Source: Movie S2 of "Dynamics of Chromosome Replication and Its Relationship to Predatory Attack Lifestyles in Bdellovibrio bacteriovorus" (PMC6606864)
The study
The authors use time-lapse fluorescence microscopy to follow the DNA replication machinery (replisomes) in single cells of Bdellovibrio bacteriovorus, a small bacterium that invades and grows inside other Gram-negative bacteria, here Escherichia coli.

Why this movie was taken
It is part of the basic description of replication in the predator, strain HD100 DnaN-mNeonGreen/PilZ-mCherry, with untreated E. coli S17-1 prey under an agarose pad. Red is PilZ-mCherry, which labels the predator's cytoplasm. Green is DnaN-mNeonGreen, the replication sliding clamp; compact spots are read as assembled replisomes, diffuse signal as clamp not in replisomes. Grey is bright-field; the prey carries no fluorescent label. Single merged panel, one frame every 5 min, printed clock from -30 to 300 min (zero is a reference point chosen by the authors). Scale bar 1 µm.

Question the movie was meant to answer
Where and when does the DnaN signal form spots in the predator, and how do their number and position change over time?

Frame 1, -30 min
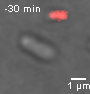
The predator, a single *Bdellovibrio* cell, is still in attack phase: free, outside its prey and showing no sign of copying its chromosome. PilZ-mCherry fills its cytoplasm, outlining a cell about 1.3 µm long, nearly 2 µm from the nearest *E. coli*. That prey is an intact, unlabelled rod, almost twice as long, with no predator attached and no sign of rounding.

From other work, attack-phase cells swim with a polar flagellum and carry one chromosome that they do not replicate. After attaching, the predator enters the periplasm, between the prey's outer and inner membranes, and the prey usually rounds into a bdelloplast. There it digests prey macromolecules, grows into a filament, copies its chromosome several times, then divides into multiple progeny that lyse the prey remnant. Growth and replication are thus separated from hunting.

DnaN, the ring that tethers DNA polymerase to its template, tests when that switch happens: clamps concentrated at replication forks should make a spot, and more spots should mean more separately resolved replisomes. No DnaN spot is visible now, consistent with no assembled replisome. Diffuse clamp is not evident either, but it probably lies below the display threshold: in the study's entry movie, an attack-phase cell of this same strain is filled with diffuse DnaN.

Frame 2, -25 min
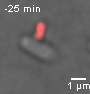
The predator has found its prey and now stands end-on against the *E. coli* side wall, near mid-cell, with one pole at the envelope and the rest of its body outside. If this is the same cell, it moved over a micrometre and turned within 5 min, which suits an attack-phase cell that is still motile under the pad, though the path between frames was not captured.

Pole-first contact fits attachment. In other work, *Bdellovibrio* binds with the pole opposite its flagellum, using type IV pili, first reversibly and then firmly, before opening a pore in the prey's outer membrane and wall. One frame cannot tell which of these stages this is, and a chance touch remains possible until the contact persists.

The prey is still a rod, so there is no sign of entry or rounding. The predator has not lengthened and shows no DnaN spot: contact alone has not produced a detectable replisome.

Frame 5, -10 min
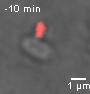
The predator is now anchored: it holds the same site on the *E. coli* side wall, one pole at the envelope, through 15 min of consecutive frames. That persistence settles the earlier doubt in favour of stable attachment over a chance touch. Its PilZ-mCherry-filled body is still essentially outside; the small changes in its outline do not show progressive entry.

The prey, meanwhile, is already being reshaped. It shortens by about a tenth by -20 min and by nearly a fifth by -10 min while widening by more than a quarter, with little change in projected area. Shortening and widening together fit rounding better than tilt, though focus may contribute. In other work, attached *Bdellovibrio* secretes DD-endopeptidases that cut peptide cross-links in the prey's peptidoglycan, so the wall loses its rod shape; *E. coli* then starts to round on average only about 2 min before invasion (PMC3276566). If those enzymes act here, the apparently static predator began remodelling its prey unusually early, at least 10 min before any visible entry.

No DnaN spot has appeared, so neither sustained attachment nor early prey remodelling coincides with detectable replisome assembly.

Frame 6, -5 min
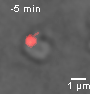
The predator is invading: within 5 min most of its cytoplasm has passed from outside the *E. coli* to within the prey's outline, near one end. PilZ-mCherry now fills a compact, roughly round body, with a thin tail leading back to about where the predator was anchored. The tail is probably the trailing part of the cell still squeezing through the narrow entry pore, though movement or weak signal at the threshold could also draw it. In other work, entry takes only minutes; retraction of type IV pili was proposed as the pull, but mutants lacking both annotated retraction motors still form bdelloplasts (PMC4237445), so the driving force is open. The round body probably reflects a curled or tilted cell rather than lost volume.

The prey is shorter and rounder, supporting the earlier reading of wall remodelling as it becomes a bdelloplast.

A faint DnaN-mNeonGreen tint appears inside the predator, but it is too weak to call a replisome; diffuse clamp concentrated by the cell's compact or end-on shape could explain it. Replication is not yet demonstrated.

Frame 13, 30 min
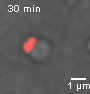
The predator has finished entering and is now settled inside its prey, but has not yet begun visible growth or replication. The trailing tail is gone by 0 min, and the PilZ-mCherry-filled cell then lies as a short rod along one side of the rounded *E. coli*. The prey's contents form a compact body beside it, as expected if the predator occupies the periplasm and displaces the prey protoplast. Most rounding is over by about 5 min, after which the bdelloplast changes little.

For the rest of the interval the predator stays about 1.2 µm long. In other work, this early stage is when it reseals the entry pore, kills the prey, starts digesting it and switches from attack-phase to growth-phase genes; none of that is directly visible here.

The faint DnaN-mNeonGreen tint returns at 5 and 10 min but is absent by 20 min. It recurs in the extended rod, so compact cell shape alone is a weaker explanation; clamp signal fluctuating near threshold fits better. Entry therefore precedes detectable replisome assembly by at least 30 min, probably because the predator must first remodel its physiology and gain nutrients.

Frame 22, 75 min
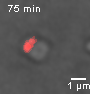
The predator stays in its pre-replicative phase for another 45 min: it remains about 1.2 µm long along the same side of the bdelloplast, and DnaN-mNeonGreen forms no stable spot. Its ragged, shifting PilZ-mCherry outline does not add up to growth, and the thinner signal at one end at 75 min is probably flicker near threshold rather than constriction.

A faint DnaN tint appears at 40 min, then in three consecutive frames from 60 to 70 min, a little larger each time and in the same half of the cell, but it is gone at 75 min. This could be clamp beginning to gather toward one pole, or diffuse clamp crossing the display threshold. It is at least ten times weaker than a clear focus should be and does not last, so initiation is not established.

The prey protoplast hardly changes in shape or size, so any digestion is not obvious in bright-field. The predator is probably taking up nutrients and making growth and replication proteins, including the initiator DnaA, before it commits. The lag from entry to a stable replisome is now at least 75 min.

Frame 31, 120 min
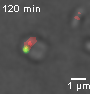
The predator has begun replicating its chromosome: a compact DnaN-mNeonGreen focus, absent at 75 min, appears at one pole by 80 min and persists to 120 min. Unlike the earlier tints, it is stable and distinct, as expected if clamps are loaded at forks. This puts detectable assembly about 80 min after entry.

The focus stays at or just inside that pole; its small shifts and brief dimming at 85 and 110 min do not amount to migration or disassembly. Bidirectional replication makes two forks, so one focus probably contains sister replisomes too close to resolve. The pole is the one farthest from the entry site: the trailing tail at -5 min pointed to the other end, and the rod has held its orientation in every frame since. It is therefore probably the invasive pole, although a flip within the few minutes of entry cannot be excluded. Other work on *Bdellovibrio* finds that replication starts at that pole almost without exception (PMC10294633).

The predator barely lengthens, so initiation precedes obvious filament growth. Its PilZ-mCherry dims, through bleaching or dilution. A slender, weakly PilZ-labelled cell seen nearby at 120 min, probably another free predator, shows no DnaN focus.

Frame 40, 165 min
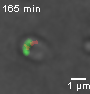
The predator is now growing into a filament, and its one replisome site has become two. Until 145 min DnaN-mNeonGreen has a single main focus, which enlarges and shifts about 0.5 µm inward from the pole. At 150 min a distinct focus stands at the original pole again, with weaker clamp along the rest of the cell. By 155 min two foci of similar brightness lie about 0.5 µm apart, one at that pole and one near the bend of the filament. At 160 and 165 min the polar focus stays and the second concentration is broader and farther along.

A second site thus appears about 70 min after the first. In other work the first replisome leaves the invasive pole and replication then restarts from the chromosome left there (PMC10294633), which fits inward movement followed by a new polar focus. Separation of the two sister forks would look the same, and free clamp may fill the space between the sites.

The predator curves around the prey protoplast and reaches roughly 1.7 µm, so growth becomes obvious only after initiation. The protoplast loses contrast, probably through digestion, though focus could contribute.

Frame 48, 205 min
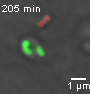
The predator is now running replication at several sites along its growing filament. At 165 and 170 min clamp is strong at the original pole, weaker near the bend and little at the far end. At 175 min a bright DnaN-mNeonGreen focus sits at the far end, about 0.7 µm along, and the concentration near the bend is almost gone. By 180 min a third focus has risen at the bend. At least three replisome regions are therefore likely, though blur prevents a count.

The simplest reading is that the second replisome travelled to the far end and a further one then formed or moved in behind it. In other work, a replisome follows a newly copied origin toward the pole opposite the invasive one (PMC10294633). A new initiation on an origin already at the far end is also possible, and unresolved fork pairs could raise the apparent count.

The far focus dims at 190-195 min, then recovers and lies about 0.5 µm farther around the protoplast by 205 min, as the filament reaches roughly 2-2.5 µm. The gap in DnaN is not evidence of division: PilZ is now nearly undetectable in this cell, so its outline cannot be followed.

Another PilZ-labelled predator, outside the bdelloplast at 205 min, has no DnaN focus, again separating hunting from replication.

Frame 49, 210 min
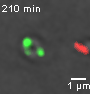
The predator is still replicating at several sites, but its clamp is now distributed unevenly among them. Over 5 min DnaN-mNeonGreen tightens into a bright, rounded focus at the bend of the filament and a compact one at the far end, while the region at the original pole dims without vanishing. Replisomes near that pole may be finishing or unloading, or they may have moved along the filament to join those at the bend; in other work, replisomes that form at the invasive pole move away from it toward mid-cell (PMC10294633). A slight tilt of the curved filament could also dim the pole, so one frame does not establish termination.

The far focus is shorter than at 205 min but keeps its place at the end of the arm.

The free predator has left its place beside the bdelloplast, and a PilZ-mCherry-bright cell lies about 3 µm away, against a neighbouring cell. It could be the same swimmer or another; contact is not yet attachment, and it too shows no DnaN focus.

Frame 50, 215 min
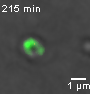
The predator appears to be releasing clamp from its far replisome while at least one region still replicates. Within 5 min the compact far DnaN-mNeonGreen focus falls to less than half its brightness and spreads, and clamp now fills a horseshoe around the prey remnant, with one bright concentration left at the bend. Clamps coming off DNA as forks finish would diffuse through the cytoplasm and trace the filament like this. A focus shift could also blur the spots, so termination needs the diffuse signal to persist, and no division is visible.

The diffuse clamp also outlines the cell now that PilZ is near threshold. It runs from the original pole through the bend and on to the far site, filling the stretch that had been dark, so these regions belong to one curved filament and the dark gap was a lack of clamp rather than a break. The ends have not met, and a tilt or further curling could hide some length.

The PilZ-bright predator touching the neighbouring cell is gone, so that contact did not become stable attachment.

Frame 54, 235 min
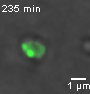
The predator is winding replication down across much of the filament while one or two replisome regions stay active on one side. The earlier test for termination is partly met: the far arm has no compact focus from 215 to 235 min and keeps diffuse DnaN-mNeonGreen, as expected if finished forks have released their clamps. Lasting defocus of that arm is still possible.

The active side is restless. Its single main focus at 220 min becomes two at 225 min, one large elongated mass at 230 min, then a bright focus with a weaker neighbour at 235 min. Nearby replisomes probably separate and come back within the resolution limit as the chromosomes and coiled filament move; these changes need not mean new initiation. The brightest focus also shifts along the bdelloplast edge, but a moving replisome and a sliding filament would look alike.

Diffuse clamp now covers the formerly dark centre, probably because the coiled filament occupies space vacated by digested prey. No septum or separate progeny is visible, so residual replication precedes any detectable division.

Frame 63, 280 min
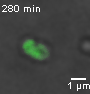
The predator has probably finished replicating and now appears to be reorganising its filament, perhaps in preparation for division. At 240 min DnaN-mNeonGreen still has one bright focus and a dimmer neighbour; at 245 min it has two equally bright, compact foci about 0.7 µm apart, on opposite sides of the coil. Nearby replisomes may have separated, or the turning coil may have brought a hidden one into view. Both are gone by 250 min, leaving clamp diffuse through the whole coil.

No compact focus returns by 280 min, even as the filament shifts, and total clamp signal to 260 min stays within about a quarter of its 245 min value. Replisome disassembly with clamp release therefore explains the loss better than bleaching or lasting defocus. Detectable replication thus ran from about 80 to 245-250 min, roughly 165 min, ending later on the active side than in the far arm. The uneven patches at 255, 260 and 280 min are broad and more likely reflect overlapping coils than new forks.

From 260 min the compact coil becomes longer, and by 265 min a shallow indentation marks one side, deepest at 280 min. In other work, division rings form one after another, the first 10-20 min before the last replisome disassembles, yet come apart almost together before the filament splits (PMC10294633). The indentation could be early septation, but uncoiling or a fold between neighbouring arms would look the same. No separate progeny can be counted, and the bdelloplast has not visibly lysed.

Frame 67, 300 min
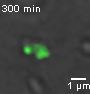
The predator has probably divided, and its progeny seem to be moving apart inside or out of the prey remnant. From 285 min the smooth coil becomes angular, with blunt tips that shift between frames, as expected of separate short cells jostling. At 295 min a slender DnaN-labelled arm extends from the cluster and by 300 min is gone, perhaps a daughter escaping, though its departure was not captured and it could have swung back. By 300 min a rounded body is almost separated from the remaining mass, the best sign of division so far. The gap opens on the opposite side from the earlier indentation, which had become shallower by 285 min, so that indentation need not have been a septum.

The rounded body is bright with DnaN-mNeonGreen from 285 min, elongates and dims at 295 min and rounds again. A daughter tilting end-on, stacking its diffuse clamp, would do this, but at 300 min it is nearly as bright as the foci at 245 min, so a late replisome is not excluded.

In other work, progeny lyse the remnant and resume hunting. Here its boundary weakens, but complete lysis and progeny number remain unresolved. A faint body about 1.2 µm long lies against the arm's tip at 295 min, and a similar rod lies about 1.6 µm farther away at 300 min. At less than half the original prey's length it is predator-sized; lacking DnaN and PilZ signal, it could be a released daughter out of focus or an unrelated cell.

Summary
*Bdellovibrio* separates hunting from reproduction: it copies its chromosome only inside prey, then divides after replication ends. Here a free predator without a DnaN focus (-30 min) touched an *E. coli* by -25 min, stayed anchored until -10 min while the prey already shortened and widened, and was mostly inside by -5 min. For about 80 min it stayed near 1.2 µm long with no stable replisome, probably while switching its gene expression and starting to digest the prey. A polar DnaN focus then appeared (80 min) and persisted. It moved inward, a second site was present by 150-155 min as filament growth became obvious, and a third by 180 min. Replication became uneven at 210-215 min, when first the original pole and then the far end lost their clamp concentrations while the bend stayed bright. Two compact foci were visible at 245 min and none at 250 min, leaving diffuse clamp, consistent with fork completion. A shallow indentation appeared by 265 min, and by 300 min a nearly separate body suggested division. Full lysis and progeny number were not resolved.

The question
Mostly answered for timing and first position. No stable DnaN focus forms in the free, attached or newly internal predator (-30 to 75 min); one appears at 80 min, and the last are lost between 245 and 250 min, about 165 min later. These times lie within the spread the study reports for predators that began as free-living cells (first replisome 74 ± 26 min, second 59 ± 20 min after it, third 32 ± 18 min after that, total 144 ± 26 min). The first focus lies at or just inside the pole farthest from the entry site, so probably the invasive pole, and shifts about 0.5 µm inward by 145 min. Two foci are resolved at 155 min (original pole and bend), and again at 175 min (original pole and far end), with three at 180 min. One bright focus at the bend and one at the far end dominate at 210 min; one or two remain on the bend side at 215-240 min, and two lie on opposite sides of the coil at 245 min. Exact replisome numbers and new initiation versus fork separation remain unresolved, because foci blur together and the filament curls. The bright body at 285-300 min could hide a late replisome; in the study's two-prey movie, foci blur out for 5-10 min and return.

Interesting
1. The prey shortens and widens from -20 min, at least 10 min before visible entry, whereas *E. coli* rounds on average about 2 min before invasion (PMC3276566). Wall remodelling may begin well before entry in some attacks. Moderate confidence, since this is one cell and focus could contribute. Test: label prey peptidoglycan and compare predators lacking the DD-endopeptidases, imaging every minute.

2. PilZ-mCherry fades almost completely during growth, whereas a newly arrived predator is bright at 210 min. Bleaching is a likely main cause: in the study's 1-min movie, a predator still outside its prey loses about half its displayed PilZ signal within some 35 min, without growing. Dilution or lower expression may add to it, because in the two-prey movie PilZ becomes visible again in a filament that had lost it. Low confidence in any regulation. Test: image sparsely, measure PilZ protein through the cycle, and use a constitutive marker.

3. Replisomes vanish from the far arm by 215 min but persist elsewhere until 245 min. Chromosome copies may finish at different times, as in other prey, where the first round ends near the former flagellar pole and division rings start forming 10-20 min before the last replisome disassembles (PMC10294633). Here no indentation is seen until 265 min, so assembly of the division machinery may start before the last fork finishes while constriction waits. Low to moderate confidence, from one coiled cell without a division marker. Test: three-dimensional imaging with origin, terminus and FtsZ labels, then delay late forks and see whether constriction is delayed.

